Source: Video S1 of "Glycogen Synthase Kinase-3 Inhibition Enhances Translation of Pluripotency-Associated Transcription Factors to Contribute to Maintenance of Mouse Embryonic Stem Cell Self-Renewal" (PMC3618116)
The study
The authors inhibit the kinase Gsk-3 with small molecules, or use cells lacking both Gsk-3 isoforms, and measure RNA and protein levels of transcription factors linked to pluripotency, including Nanog, Tbx3, Oct4 and c-Myc.

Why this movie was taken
It is the vehicle control (DMSO) for a companion movie of cells given the Gsk-3 inhibitor CHIR99201 at 3 µM. Live Nanog-TNG mouse embryonic stem cells, growing in colonies in serum plus LIF, were kept for 1 h at 37°C on a confocal microscope before DMSO was added. In this line GFP is under the control of the endogenous Nanog promoter, so GFP reports Nanog promoter activity, not Nanog protein itself. Single panel. The blue-purple-pink-red colours look like an intensity scale, but the paper does not explain them. One image every 10 min for a stated 24 h; the file has 157 frames, which at 10 min would be about 26 h. No clock or scale bar is visible; the scale is not given.

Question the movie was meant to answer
How does Nanog reporter fluorescence behave over time in individual cells and colonies without Gsk-3 inhibitor?

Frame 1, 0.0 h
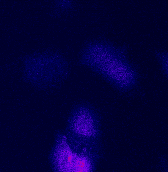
Mouse embryonic stem cells hold themselves in a self-renewing state through a network of transcription factors that includes Nanog and Oct4. In serum, LIF sustains this network through Stat3, yet other work shows that Nanog stays uneven, with cells drifting between high and low expression while mostly remaining undifferentiated. Gsk-3 is one brake on the network: it marks β-catenin and c-Myc for destruction, and β-catenin, when spared, relieves Tcf3 repression of targets such as Nanog. Here only DMSO is given, so Gsk-3 should stay active, and the movie asks how the Nanog promoter behaves unaided. GFP is usually long-lived, so it probably sums promoter activity over many hours: it can rise fairly promptly but will lag when the promoter shuts down, and division dilutes it.

At the start the population is already heterogeneous. One compact group reports the strongest Nanog promoter activity, with a moderately expressing neighbour just beside it; an elongated group farther off is moderate to weak, and another is barely above background. Individual cell borders are not resolved, so each patch may be one cell or several, and differences in focal height could exaggerate the contrast. GFP-negative cells, if present, would be invisible.

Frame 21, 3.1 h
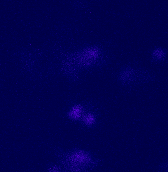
The Nanog-reporting cells divide almost in step under DMSO: between 1.5 and 2.5 h cells round up in every group and smaller pairs replace them. The clearest is the moderately expressing cell beside the strongest group. It rounds by 2.0 h, becomes two similarly bright daughters by 2.3 h, each about 0.7 of its diameter with roughly half its GFP, and both are softer and dimmer by 3.1 h, probably as they flatten. That patch was therefore one cell.

The elongated group gives a bright and a dim body at 1.7 h and a more equal pair at 2.3 h; the faintest group's cell splits by 2.0 h. A rounded cell of the strongest group crosses the field edge, and two bodies lie there at 2.3 h, so that division is less secure. Sister and cousin embryonic stem cells keep similar cycle lengths in other work (PMC9417417), so these may be small clones; shared handling is another possibility. Rounding packs existing GFP into a thicker body, so the flashes need not mean a promoter burst.

All groups also dimmed within the first half hour, too fast for promoter shutdown with stable GFP. The two brightest partly recovered by 0.8 h, so focus explains this better than bleaching.

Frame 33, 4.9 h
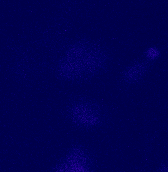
The two daughters appear to settle back into the colony as interphase cells. They are still separate at 3.4 h, but by 3.7 h they form one soft, dimmer patch that then changes little through 4.9 h. The elongated group also blends into a broad, faint signal by 3.7 h. Spreading thins the GFP along the light path, so this early fall followed by a plateau fits shape or focal height better than progressive Nanog promoter shutdown.

The strongest group flares repeatedly, at 3.4, 4.0 to 4.2 and 4.5 h, each time returning within about 20 min; at 4.5 h the signal is a small compact body. Rounded cells or fragments passing through the focal plane at the field edge fit, and no daughter pair is resolved. It still reports the most GFP.

The weak group is now the patch left by the dimmer body of the 1.7 h pair; the group that was faintest at the start has almost vanished. A small round cell near this weak patch stays compact, with no lasting loss of GFP, for nearly 2 h while drifting toward it. That is long for mitosis; it may be loosely attached or unhealthy. Its steadiness argues against bleaching dimming every cell equally. No cell shows a sustained reporter rise.

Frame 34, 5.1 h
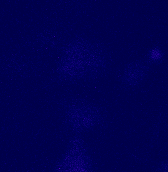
The Nanog promoter shows no readable change over these ten minutes, which is too short for long-lived GFP to report a shutdown. Every group dims together by about 15 to 20%, the daughters' patch by slightly more. Cells in separate groups would not lose stable reporter in step this fast, so a small shift in focal height is the likeliest cause, not flattening of one pair.

The colonies are still shifting shape. The strongest group now extends a narrow, faint tip toward the daughters' patch, possibly a cell edge or a cell shifting within the colony. The weak group no longer reaches toward the small round cell, and the gap between them looks slightly wider, so the earlier approach has not led to a stable join. That cell stays compact and comparatively bright, which still fits a loosely attached or unhealthy cell better than a mitotic one. No new division is visible.

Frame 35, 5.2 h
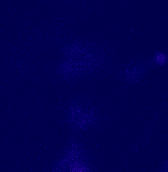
The Nanog promoter again shows no readable change: every group keeps roughly its previous GFP level, as expected when a long-lived reporter is sampled ten minutes later. The daughters' patch has not continued to fade, which supports flattening, focal height or noise as the cause of its earlier dip, rather than promoter shutdown.

The small round cell is the one that clearly moves. It shifts by roughly half its own width while the weak group stays put, so this is not whole-field drift. Its path runs around the group rather than away from it, leaving the gap about the same. Staying compact and bright while moving freely still suits a loosely attached cell, though health cannot be judged from GFP alone.

The strongest group has a slightly more concentrated signal at the field edge, possibly a cell rounding or shifting into view, but one frame cannot separate this from flicker. No division is resolved.

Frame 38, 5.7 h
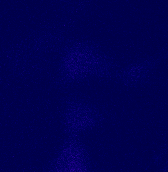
The small round cell leaves the imaged volume abruptly, with no gradual loss of its reporter. It is still compact and at least as bright at 5.4 h after shifting slightly farther from the weak group, but by 5.5 h it is gone, and it has not returned at 5.7 h. Nanog promoter shutdown cannot erase long-lived GFP in ten minutes. Most likely the loosely attached cell lifted off or floated out of the focal plane or field; lysis, which would release its GFP, is also possible, though no fragments are seen. Joining the weak group is less likely, since that group gains no comparable signal.

The remaining groups keep similar GFP levels while shifting shape. The strongest group's tip comes closer to the daughters' patch, probably cell spreading or rearrangement. Its concentrated signal at the field edge lasts through 5.5 h, then spreads out, without resolvable daughters. There is still no sustained promoter change.

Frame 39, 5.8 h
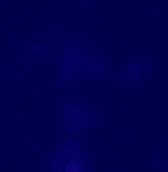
The Nanog promoter again gives no readable change over these ten minutes. All the groups sit slightly to the same side of where they were, so most of the apparent displacement is probably stage or sample drift rather than migration of the cells.

Beyond that drift, the elongated group, the daughters' patch and the strongest group all dim together by roughly a tenth to a sixth, while the weak group does not. A loss shared by most separate groups within ten minutes suits a small focus change, since long-lived GFP would not report promoter shutdown this fast. The elongated group is also more diffuse, with a faint extension on one flank. The strongest group's faint tip still points toward the daughters' patch, which supports a persisting cell extension or neighbouring cells, though contact cannot be resolved.

The small round cell has not clearly returned. A tiny speck of signal appears in the faint area beside the elongated group, but one frame cannot separate cell material from flicker. No division is visible.

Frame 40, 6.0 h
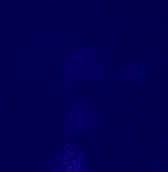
The Nanog promoter again shows no readable change, and the cells mostly keep their arrangement. The whole field slides back by nearly the distance it drifted ten minutes earlier, so the shift of the elongated group toward the weak group is mainly that return and is not evidence of cells migrating. What remains after it is no larger than the usual scatter of such faint patches.

Every group is also slightly brighter than ten minutes ago, recovering much of the previous dip. Stable GFP cannot fall and rebuild in step across separate groups this quickly, so the dip was focus rather than the start of promoter shutdown. The daughters' patch is broad and diffuse, which suits interphase cells that have flattened. The strongest group still reports most Nanog promoter activity.

The tiny speck beside the elongated group is gone, leaving only faint diffuse signal nearby, so it was probably flicker or a passing fragment rather than a settled cell. No division is visible.

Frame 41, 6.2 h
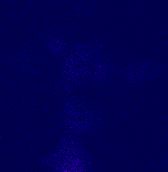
A cell or small cluster beside the elongated group, on the side away from the weak group, has gathered its GFP into a distinct patch where there was only faint, diffuse signal at 6.0 h. Ten minutes is very short for the Nanog promoter to fire and new GFP to be translated and mature, so this is more likely GFP already made. A dim cell may be rounding, possibly for mitosis, or moving into the focal plane. A floating cell settling is also possible, but nothing links it to the round cell lost at 5.5 h. One frame cannot decide; a daughter pair would.

The elongated group itself is more diffuse, without its earlier concentrated area, which suits spreading or a focal change. The strongest group's tip reaches closer to the daughters' patch, continuing the rearrangement, though contact is unresolved. It still reports the most Nanog promoter activity, with no sustained change.

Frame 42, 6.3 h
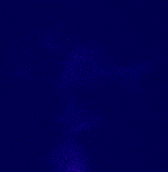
The cells keep rearranging without a readable change in Nanog promoter activity. The distinct patch beside the elongated group did not develop into a daughter pair: it is already fainter and more diffuse. That weakens mitotic rounding as the explanation for its appearance at 6.2 h; a dim cell passing briefly through the focal plane, or noise, now fits better. Neither its appearance nor its fading should be read as promoter activity.

The elongated group's GFP lies mostly in the part farther from the weak group, while a faint band now bridges the two. Cells at the facing edges may be spreading toward each other, as neighbours in a growing colony can, but junctions cannot be seen and an earlier reach by the weak group did not last.

The daughters' patch has drawn its clearest signal into a narrow, oblique band on the side facing the strongest group, probably through changed cell shape or focal height. The strongest group still reports the most promoter activity.

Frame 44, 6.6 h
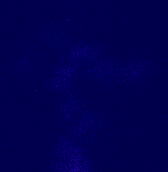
The elongated group opens out into several GFP-reporting patches, so it is probably several cells rearranging rather than one. At 6.5 h its broad signal has become an arc with a separate patch on the side facing the weak group. By 6.6 h the arc has thinned in the middle into two patches, around a dim centre that could be a gap, a low-GFP cell or cells out of focus. No compact, bright rounding precedes this, so sliding or spreading fits better than division, though a missed mitosis is possible. The faint bridge noted at 6.3 h now looks more like a cell or cells between the groups than edges reaching toward each other.

The daughters' patch also resolves into two dim parts, perhaps the two daughters moving apart, though their identities were lost when they merged. The strongest group still leads, and redistribution of existing GFP explains these changes without altered Nanog promoter activity.

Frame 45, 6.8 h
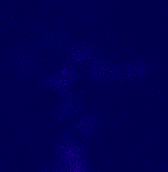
The Nanog promoter shows no readable change over these ten minutes, and most of the new arrangement holds. The elongated group keeps its two main GFP-reporting patches around the same dim centre, which makes that opening less likely to be flicker and supports several cells having moved apart. It could still be a gap, a low-GFP cell or cells out of focus. One patch has become more diffuse, while the other shows two small concentrations. These could be neighbouring cells or uneven shape, but they are barely above noise and followed no bright rounding, so they are not evidence of a division.

The two dim parts of the daughters' patch also persist, which modestly supports two separate interphase cells. Very faint signal remains on the outer side of the elongated group in both frames, probably from low-reporter or out-of-focus cells. The strongest group still leads, so the differences between cells persist under DMSO without a detectable promoter shift.

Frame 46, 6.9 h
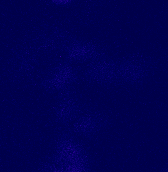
A GFP-reporting cell, or part of one, appears at the field edge beyond the elongated group, on the side away from the strongest group, where there was no clear signal ten minutes earlier. The other groups stay nearly in place, so whole-field drift did not bring it in. New GFP is unlikely to build up this fast. A cell with earlier Nanog promoter activity has more likely moved into view, risen into focus or rounded up just at the border, and nothing links it to the round cell lost at 5.5 h.

The two main patches of the elongated group are now more cleanly separated, with the signal between them thinned, which further supports several cells rearranging. The daughters' two dim parts also remain distinct. The strongest group spreads a faint flank along its field edge, perhaps a neighbour entering view or a cell flattening, and still reports the most. No division or sustained reporter change is visible.

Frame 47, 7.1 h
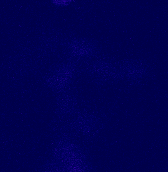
The cells go on rearranging without a readable change in Nanog promoter activity. The cell at the far field edge is still there and slightly clearer, so its arrival was not flicker. A cell continuing to enter the field or focus explains this better than new GFP made in ten minutes, though rounding at the border remains possible.

In the elongated group, the patch nearer the daughters' site changes from a narrow oblique band to a broader shape reaching outward, while its partner stays separate, so the cells probably keep spreading around the dim centre. One of the two dim parts at the daughters' site shifts toward this broadened patch and the other becomes more diffuse. Such unequal changes suit independent interphase cells, but the signal is too near noise to show contact.

The strongest group blunts its narrow tip into a broader front and still reports the most promoter activity. No division is visible.

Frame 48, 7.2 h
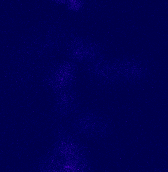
The cell at the far field edge moves farther into view. Its clearest reporter signal now reaches deeper into the field and sits to one side of where it was, with only a faint remnant at the old border position. The other groups do not make a matching shift, so this is probably real movement, or a second cell entering beside the first, rather than new GFP from the Nanog promoter. This continued entry makes brief rounding at the border less likely.

The elongated group's patch nearer the daughters' site draws in its outward reach and lengthens toward the nearer daughter part, so their signals almost run together. The cells may be coming alongside each other, but overlap cannot be told from contact. The other daughter part stays separate and dim.

The strongest group shows two concentrations, one near its front and one at the field edge, probably neighbouring cells; no compact rounding preceded this, so it is weak evidence for division. No sustained promoter change is visible.

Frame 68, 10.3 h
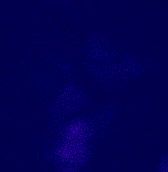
The strongest group moves farther into the field and becomes a larger, brighter GFP-reporting mass, while the other groups do not brighten with it. Its signal broadens from 7.7 h, is most intense near 9.2 h, and stays strong as the mass lengthens toward the merged patch next to it. Three hours is long enough for the Nanog promoter to add GFP, so a local rise is possible for the first time. Cells sliding into view, stacking or rising into focus could give the same result, and the advance from the edge makes that likelier. A notch at 8.8 h and two concentrations at 10.3 h suggest several cells, but no daughter pair is traceable.

The elongated group is splitting up: one patch merges with the nearer daughter part, and the other spreads toward the weak group until their faint signals are continuous. Only a faint strand remains of the farther daughter part.

The far-edge cell is gone by 7.7 h, so its entry at 7.2 h was transient rather than settlement. Another cell enters at a different border by 9.8 h.

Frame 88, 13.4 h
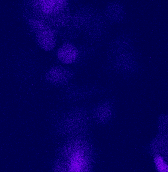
The field gains GFP-reporting cells, mainly by arrival at its borders and probably by division. A group appears at the border beyond the former elongated group by 11.4-11.8 h and spreads inward. Such rapid appearance suits colony spreading, migration or cells entering focus better than Nanog promoter activation in formerly dark cells. A large rounded cell lies ahead of it from 12.9 to 13.2 h; by 13.4 h two smaller bodies near that site together hold about its GFP, so it probably divided, with a third cell close to the colony.

At 12.0 h part of the former elongated group gathers into a rounded cell. It becomes two unequal bodies by 12.2 h and, at 12.3 h, a compact, very bright one, no brighter than the rounded cells of 1.5-1.7 h, with a dimmer one beside it. The bright body fades over the next half hour and is gone by 12.9 h. Because it forms within an existing patch, it probably did not float in. A division with daughters at different heights, or a dying cell, fits; a promoter pulse does not.

The strongest group first lengthens, then withdraws toward its edge, where its core brightens. That could combine compaction with new GFP. The merged patch fades while its neighbours shift, so the field still shows no coordinated promoter rise under DMSO.

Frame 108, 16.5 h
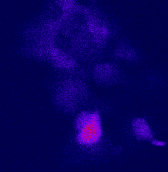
The Nanog-reporting cells go through a second burst of division about 12 h after the first. Rounded cells split beside the strongest group's flank at 13.5-13.7 h, at the border colony's flank at 14.0-14.2 h, just ahead of the strongest group at 14.2-14.3 h, beside the colony again at 14.8-14.9 h, where a thin strand of GFP still joins the daughters, and on its far side at 15.1-15.2 h. The spacing suits one cell cycle; one traced lineage in other work divided about every 9 to 10 h (PMC5833898). Descent from the first pairs is likely but cannot be traced. The bright, pointed cells on the colony's flank at 14.5 h are therefore new daughters, which later lose their outlines, and the colony becomes a loose ring around a dim centre.

The strongest group moves clear of the field edge. It peaks at 14.0 h, wavers to a low at 16.0 h, then within half an hour is a compact body about as bright as before. That is too quick and reversible for stable GFP to track the promoter, so rounding or focus fits better. The cell from the side border migrates inward, pointed ahead at 16.0 h and with a thin tail or fragment behind it at 16.5 h. No promoter burst is needed to explain these changes.

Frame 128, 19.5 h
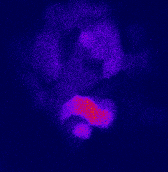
The strongest Nanog-reporting group is proliferating, with one clear and one probable division. A dim flank at 18.0 h gives way to a round cell by 18.2 h, large and bright at 18.3 to 18.5 h. By 18.6 h two smaller bodies replace it, and by 18.8 h each holds nearly half its GFP; a thin chain of signal still links them at 18.9 h, probably the last bridge of division. By 19.5 h one appears to have joined the group's crescent, while the other sits apart and dimmer. The mother's flash need not mean a promoter burst, and equal sharing would keep both daughters strong reporters.

Earlier, the compact body resolves at 16.6 h into an intense round cell against dimmer signal. By 17.1 h two bodies of similar size and brightness, each about two-thirds its diameter, lie at that site, so it probably divided. A dimmer round cell present from 16.6 h sits close by and could instead be the mother of one. One body soon stretches and fades; the other keeps the core bright to 18.0 h.

The upper colony draws separate patches on one flank into a smooth-edged mass, brightening mostly between 18.5 and 19.1 h. Compaction or focus suits that speed, though slower promoter gain may contribute. The migrating cell is nearly gone by 16.9 h. Reporter levels remain uneven under DMSO.

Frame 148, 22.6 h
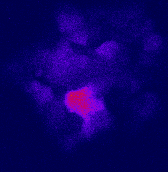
The strongest Nanog-reporting group loses signal and regains it without the promoter needing to change. It fades and elongates from 20.2 to 21.5 h. In the sharpest step, between 20.8 and 20.9 h, it loses about a third of its brightness while the upper colony loses nearly a fifth, so a shared focus shift is part of the fall. It recovers little by 22.2 h, then has a compact, intense core with a narrow tail by 22.6 h. Stable GFP is unlikely to fall and rebuild this fast, and the upper colony does not brighten with the core, so cells rounding or piling up, or a bright cell moving into focus, fits better. No daughter pair is resolved. The probable daughter left apart at 19.5 h is already dimmer at 20.0 h and a faint, broad patch by 20.6 h, probably flattening or leaving focus.

The upper colony opens up. Its smooth-edged mass arcs around a dim round centre at 20.6 h, then breaks apart by 21.1 h, leaving one compact cell among diffuse neighbours. That reversal weakens my suggestion that promoter gain helped brighten the mass earlier. Two round cells side by side near the border at 20.6 h could be daughters, but no mother is traceable.

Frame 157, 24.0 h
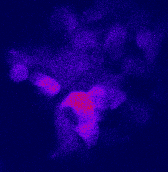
The strongest Nanog-reporting group probably completes another division. A dim flank beside its tail at 22.8 h gives way to a large, smooth oval cell at 23.1 to 23.4 h, and by 23.5 h two smaller bodies flank that site. This resembles the sequence from 18.2 to 18.6 h and a plausible mitotic duration. The two differ in size and brightness, perhaps through focal height, so the pairing is less secure: one appears to join the group's flank, and the other is no longer visible there by 23.7 h.

The group's core dims from 22.8 to 23.5 h, then brightens again by 24.0 h as cells extend into a branched mass around a dim gap. Its smaller neighbour brightens sharply between 23.7 and 24.0 h. Stable GFP cannot track the Nanog promoter so quickly, so cell packing or focus fits better. Round cells also arrive near the side border, while the upper colony stays diffuse. Reporter levels remain uneven under DMSO, without a coordinated rise.

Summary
Mouse embryonic stem cells in serum plus LIF renew themselves while expressing Nanog unevenly; active Gsk-3 is known to restrain the network partly by marking β-catenin for destruction. Here GFP integrates Nanog promoter activity: in the TNG-A line it does not decay measurably over 6 h, and more cells carry GFP than Nanog (PMC3602340). Cell shape, focal height and division also alter its brightness.

At 0.0 h one group reports strongly and others weakly. All dim within half an hour, the brightest partly recover by 0.8 h, and all are faint at about 5 to 7 h. Cells in every group round up and divide at 1.5-2.5 h, then spread. From 7 h signal climbs slowly; by 10.3 h the strongest group has moved inward, and more GFP-positive cells arrive at the borders from 11.4 h. A second burst of division follows at 13.4-15.2 h, about 12 h after the first, then further divisions at about 17 h (probable), 18.5-18.6 h (clear) and 23.4-23.5 h (less secure). Proliferation, together with arrival, is the main visible process under DMSO. My earlier "no coordinated rise" describes short intervals, not this long-term gain.

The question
Partly answered. Without Gsk-3 inhibitor, Nanog reporter fluorescence is uneven and not constant. Treating the colours as an intensity scale, total signal above background falls to about 40% of its starting value by 5 to 7 h and ends at more than twice it. The area with clear GFP grows from about 16 to 44% of the field, but the mean brightness within it at 24.0 h only matches that at 0.0 h. The net gain is therefore mainly more cells in view, through division and arrival, not brighter ones, although new GFP must be made if dividing cells are to hold their level. Individual groups brighten and fade within an hour or less, as at 16.0-16.5 and 22.2-22.6 h, too fast for stable GFP to track transcription; separate groups partly flicker together, which points to focus. Where a division is clear, the daughters share the mother's GFP about equally. Few cells can be followed for long, and GFP-negative cells are invisible. The inhibitor movie also gains total signal, about twofold, so any effect of Gsk-3 inhibition must be judged against this changing baseline, and one field of each cannot decide it.

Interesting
1. Early dip and late recovery. Cells may lose and rebuild Nanog promoter activity after transfer to the microscope, or simply leave and re-enter focus. The inhibitor movie shows no such early dip although its background rises in the same way, and partial recovery by 0.8 h argues against bleaching; focus is likelier. Z-stacks with a constitutive red nuclear marker and an untreated control would test it.

2. A lasting high-reporter neighbourhood. The strongest group leads at 0.0, 10.3 and 24.0 h despite divisions, which could reflect an inherited high-Nanog state, signals between neighbours, or just GFP carried over. I am moderately sure of the pattern, though cells may have been exchanged. Lineage tracking with a nuclear marker and a short-lived reporter would test whether sisters stay alike.

3. Divisions in step. Two bursts about 12 h apart suggest partly synchronous cell cycles, perhaps because sisters and cousins share cycle length (PMC9417417) or because handling aligned the cells; several cells also round up near 1.5-2.0 h in the inhibitor movie. The bursts are clear, their cause is not. A cell-cycle reporter in many fields, with and without handling, would separate these.

4. Compact cells that vanish. A small round cell disappears at about 5.5 h, and a bright one that formed in place at 12.0-12.3 h is gone by 12.9 h. They may be detaching, dying, or flattening after mitosis. Disappearance is clear, fate is not. Brightfield imaging and a viability dye would test it.

